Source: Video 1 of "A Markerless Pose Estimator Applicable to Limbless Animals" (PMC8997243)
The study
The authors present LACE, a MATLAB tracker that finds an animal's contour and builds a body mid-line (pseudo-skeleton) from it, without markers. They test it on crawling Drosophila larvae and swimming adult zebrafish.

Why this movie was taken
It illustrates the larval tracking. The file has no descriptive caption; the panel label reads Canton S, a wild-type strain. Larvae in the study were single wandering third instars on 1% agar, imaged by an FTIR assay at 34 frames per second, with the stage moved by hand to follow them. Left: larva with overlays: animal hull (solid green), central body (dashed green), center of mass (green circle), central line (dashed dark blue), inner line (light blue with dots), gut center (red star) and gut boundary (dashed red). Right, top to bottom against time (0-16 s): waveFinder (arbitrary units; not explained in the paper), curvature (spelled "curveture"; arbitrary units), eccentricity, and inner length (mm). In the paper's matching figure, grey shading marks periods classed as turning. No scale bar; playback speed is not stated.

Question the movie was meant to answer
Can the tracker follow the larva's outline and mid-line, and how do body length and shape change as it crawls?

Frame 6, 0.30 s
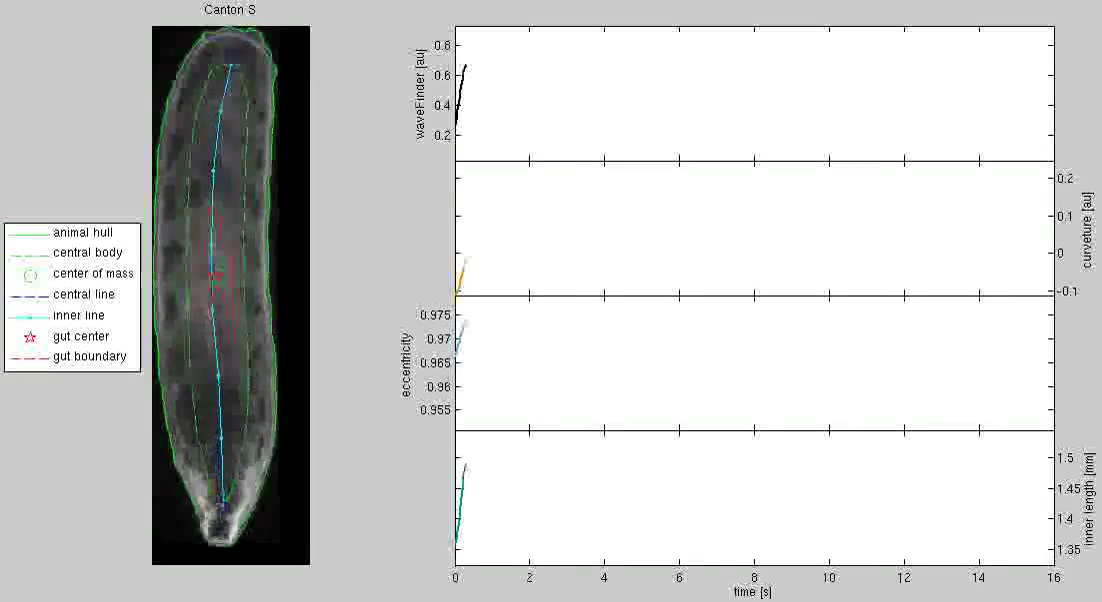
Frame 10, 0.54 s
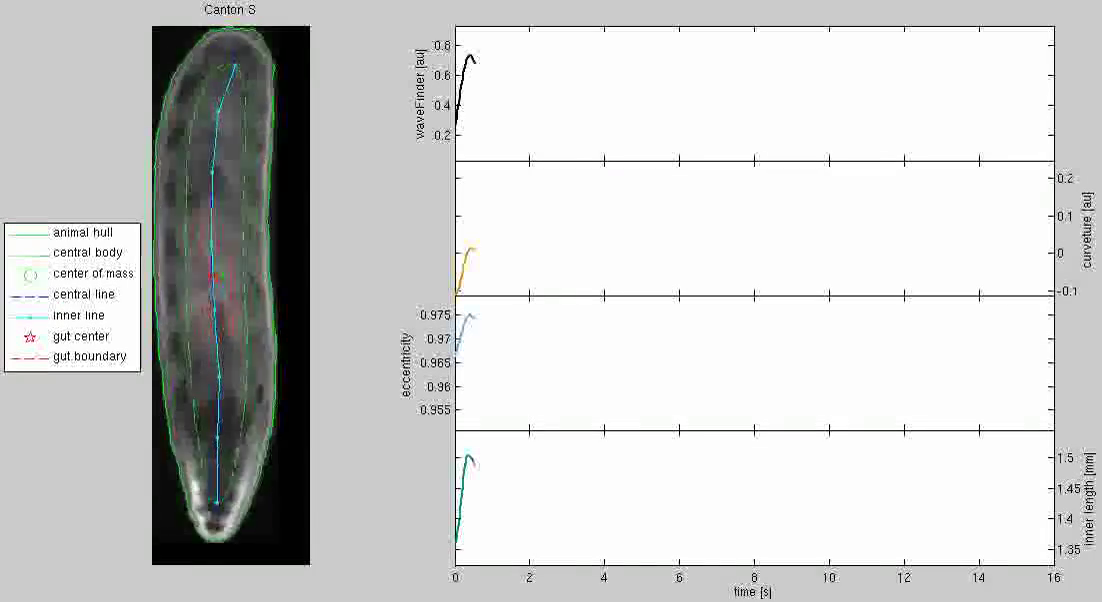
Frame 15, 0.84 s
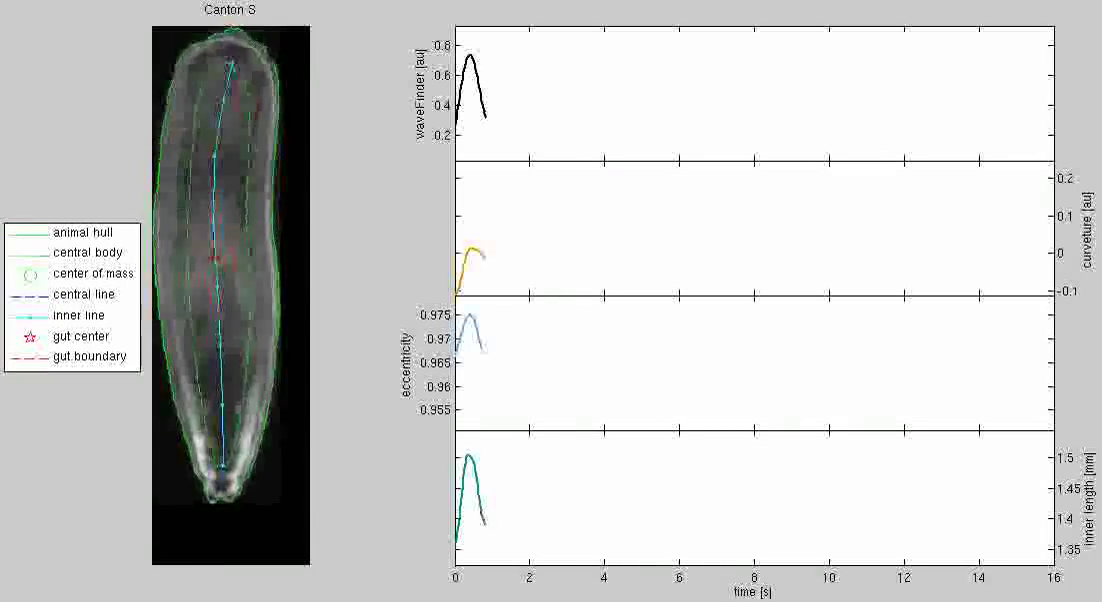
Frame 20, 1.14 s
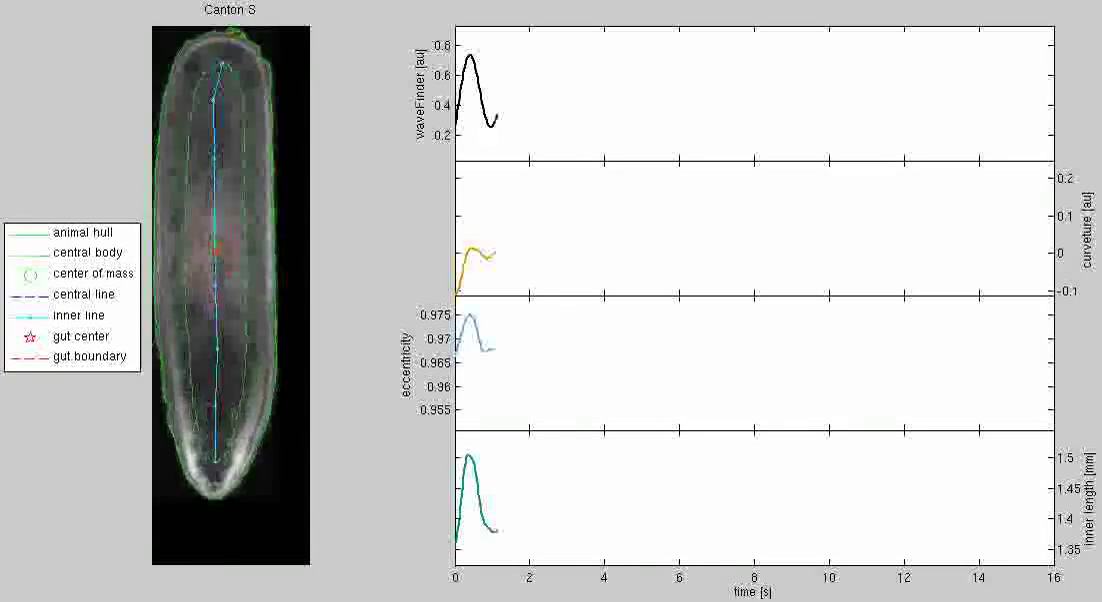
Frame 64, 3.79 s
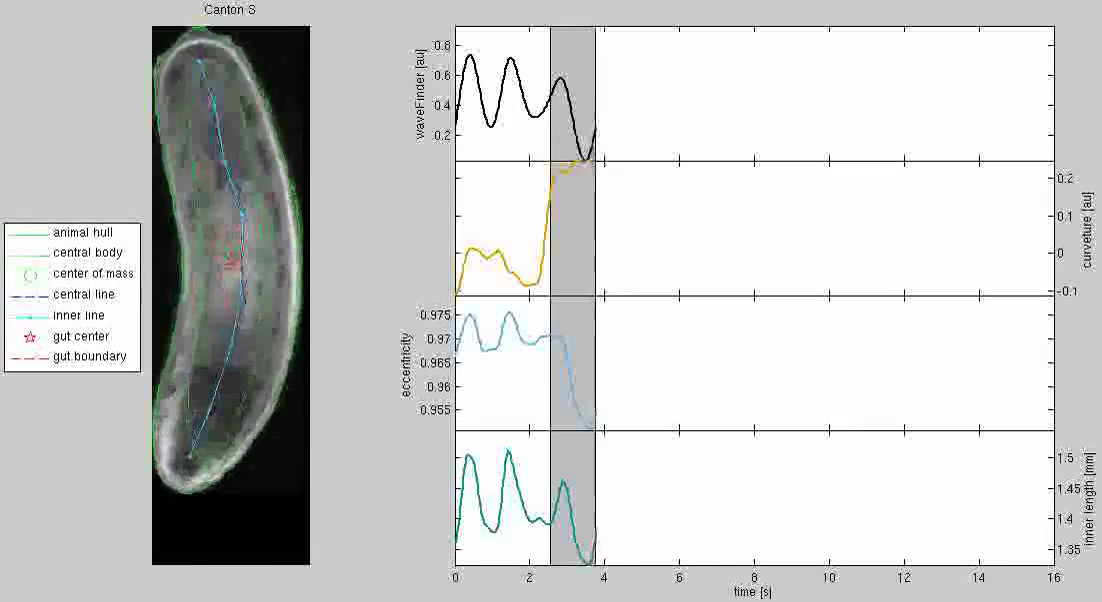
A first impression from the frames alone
A full head sweep comes with a prolonged inter-wave state: held short length and long-lasting flank patches. Seen: length holds near 1.39-1.40 mm from about 1.95 to 2.6 s, peak interval stretches to about 1.45 s, and dark flank patches persist from about 2.3 to 3.1 s, against about 0.5 s in the stride before. Later head hooks at 9.74, 10.95, 13.2 and 15.16 s occur without a comparable hold. Established: transverse muscles contract together between waves, and the length of that interval sets crawl speed. Inference: a committed turn may extend the same interval to open time for choosing a direction, rather than stopping the rhythm generator. Only one turn is recorded.

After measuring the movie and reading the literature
A larva's head sweep stretches one crawling pause
In the one large turn of one fly larva, side patches that appear once per crawling stride came on at the usual time, clearly on one side of the body, but the forward stretch that normally comes with them was about 0.1-0.35 seconds late, making that stride the longest in the movie.

This rests on one large turn in one larva. The tests that would settle the interpretation (many turns, muscle imaging, silencing) cannot be run here, and the only other movie shows zebrafish.

A crawling Drosophila larva alternates tail-to-head contraction waves with a short gap. The first reader proposed that the large head sweep comes with a lengthened gap. The observation holds. Length peaks are 1.46 s apart across the sweep and 1.02-1.28 s elsewhere. Because the drawn mid-line kinks at frame 36, I remeasured the outline: 1.44 s against at most 1.32 s, also with a length that follows the bend. Dark segmental flank patches appear in every stride. In the turn they last longest on the left (0.96 s), but the right (0.78 s) only equals an ordinary stride.

Timing says more. The patches began on schedule, 1.02 s after the previous set. Elongation was late: on the left it lagged patch onset by 0.35-0.38 s, more than in 12 of 12 other strides (0.02-0.14 s). On the right the excess was small (0.18-0.25 s against at most 0.16 s) and disappeared at the strictest threshold, where 6 of 12 strides matched it. Left patches rose before the head moved; right patches rose as it swung. Ignoring the bend had inflated the lag. Among the other strides lag did not grow with head swing, so nothing shows a graded relation.

The most economical reading is that the sweep occupies an interwave phase whose forward extension is delayed. Lateral transverse muscles contract together in this phase, for a time that follows its duration (PMC10409504). That the patches are those muscles is inference: elongation alone does not create them, since they show while the body is short (frames 39-43), but pressure or substrate contact might. Whether the delay serves choice of direction, or the rhythm generator keeps running, is untested; a short pause would look alike.

In kind this is known. Sweeps follow the end of a wave (PMC3156121), peristalsis is inhibited around large sweeps (PMC5117870), larvae pause at a wave's end before turning (PMC4446794), and bending is gated by stride phase (PMC13480992). The source's Fig. 6C plots the plateau in what appears to be the same recording, without comment in the passages read; its mutant trace has longer cycles at turns but no matching hold. What remains new is one on-time, one-sided patch onset with late extension.

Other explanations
1. Ordinary brief crawl-pause with a head cast, already described. For: peristalsis inhibition starts before strong angular speed changes (PMC5117870); larvae pause at the end of a forward wave before turning or rearing (PMC4446794). Against: nothing excludes it; patch timing only adds detail. About 65%, compatible with the preferred reading.

2. Patches are passive folds, contact or lighting. For: in the other 12 strides patches and elongation begin within 0.16 s, and the two flanks behave differently in the turn. Against: patches are present while the body is short (frames 39-43), so elongation alone does not make them; pressure or contact could. About 35%.

3. Bending hides elongation. For: a length that follows the bend cut the left lag from 0.40-0.45 to 0.35-0.38 s and the right from 0.28 to 0.18 s at half-height, so bending did inflate the lag. Against: bend-following length stays at 476-480 px from 2.17 to 2.53 s, and the left lag remains outside all 12 others. Partial contributor; about 10% as the whole explanation.

4. Tracker, filter or codec artefact. Against: independent outline measurements and single frames agree. Below 5%.

5. Ordinary stride variability. For: one event, picked after seeing it; the right flank overlaps. Against: left lag exceeds 12 of 12. About 10%.

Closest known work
Nearest: PMC10409504 (opened). Interwave duration sets speed; LT2 contracts synchronously across A2-A7 exclusively in the interwave phase, its duration correlating with interwave duration (r=0.89); transverse contraction is speculated to help drive head extension. Same: a synchronous between-wave state of variable length. Differs: top-view strides came from straight runs; no turn analysis in passages read.

PMC3156121 (opened): head sweeps over 40 degrees start after the previous peristalsis cycle ends. Same: sweep in the gap between waves. Differs: no flank or transverse measure in passages read.

PMC5117870 (opened): peristalsis inhibition accompanies fast, large sweeps and starts before them. Differs: tail speed only.

PMC13480992 (opened): bending is suppressed for most of the stride and relieved early in it. Differs: no skin or muscle state.

PMC4446794 (opened): pause turns; larvae pause at the end of a forward wave. Differs: no stride-phase patch timing in passages read.

Left as new: for one turn, patch onset on time (left flank) with late elongation.

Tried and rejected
Tracker kink at frame 36 as cause of the hold: independent lengths agree. Codec refresh as cause of patches: patches come first. Patch duration as key statistic: weakened, right flank matches an ordinary stride. Patch duration against stride period: r=0.65, p=0.015 overall, but r=0.39, p=0.20 without the turn. Lag against head swing in the other 12 strides: no relation. Mean-of-flanks variant: mis-assigned the weak strides at 3.97 and 5.29 s and gave unremarkable z scores (0.35-1.43); discarded because of the mis-assignment. Posterior half-flank lags: left 0.32-0.33 s but 0.14 s at the strictest threshold; right 0.20-0.22 s then negative, and unstable. Patch spacing as a stretch gauge: 48-52 px throughout, uninformative. A first bend-following length script failed and was rerun. Video_2 is zebrafish.

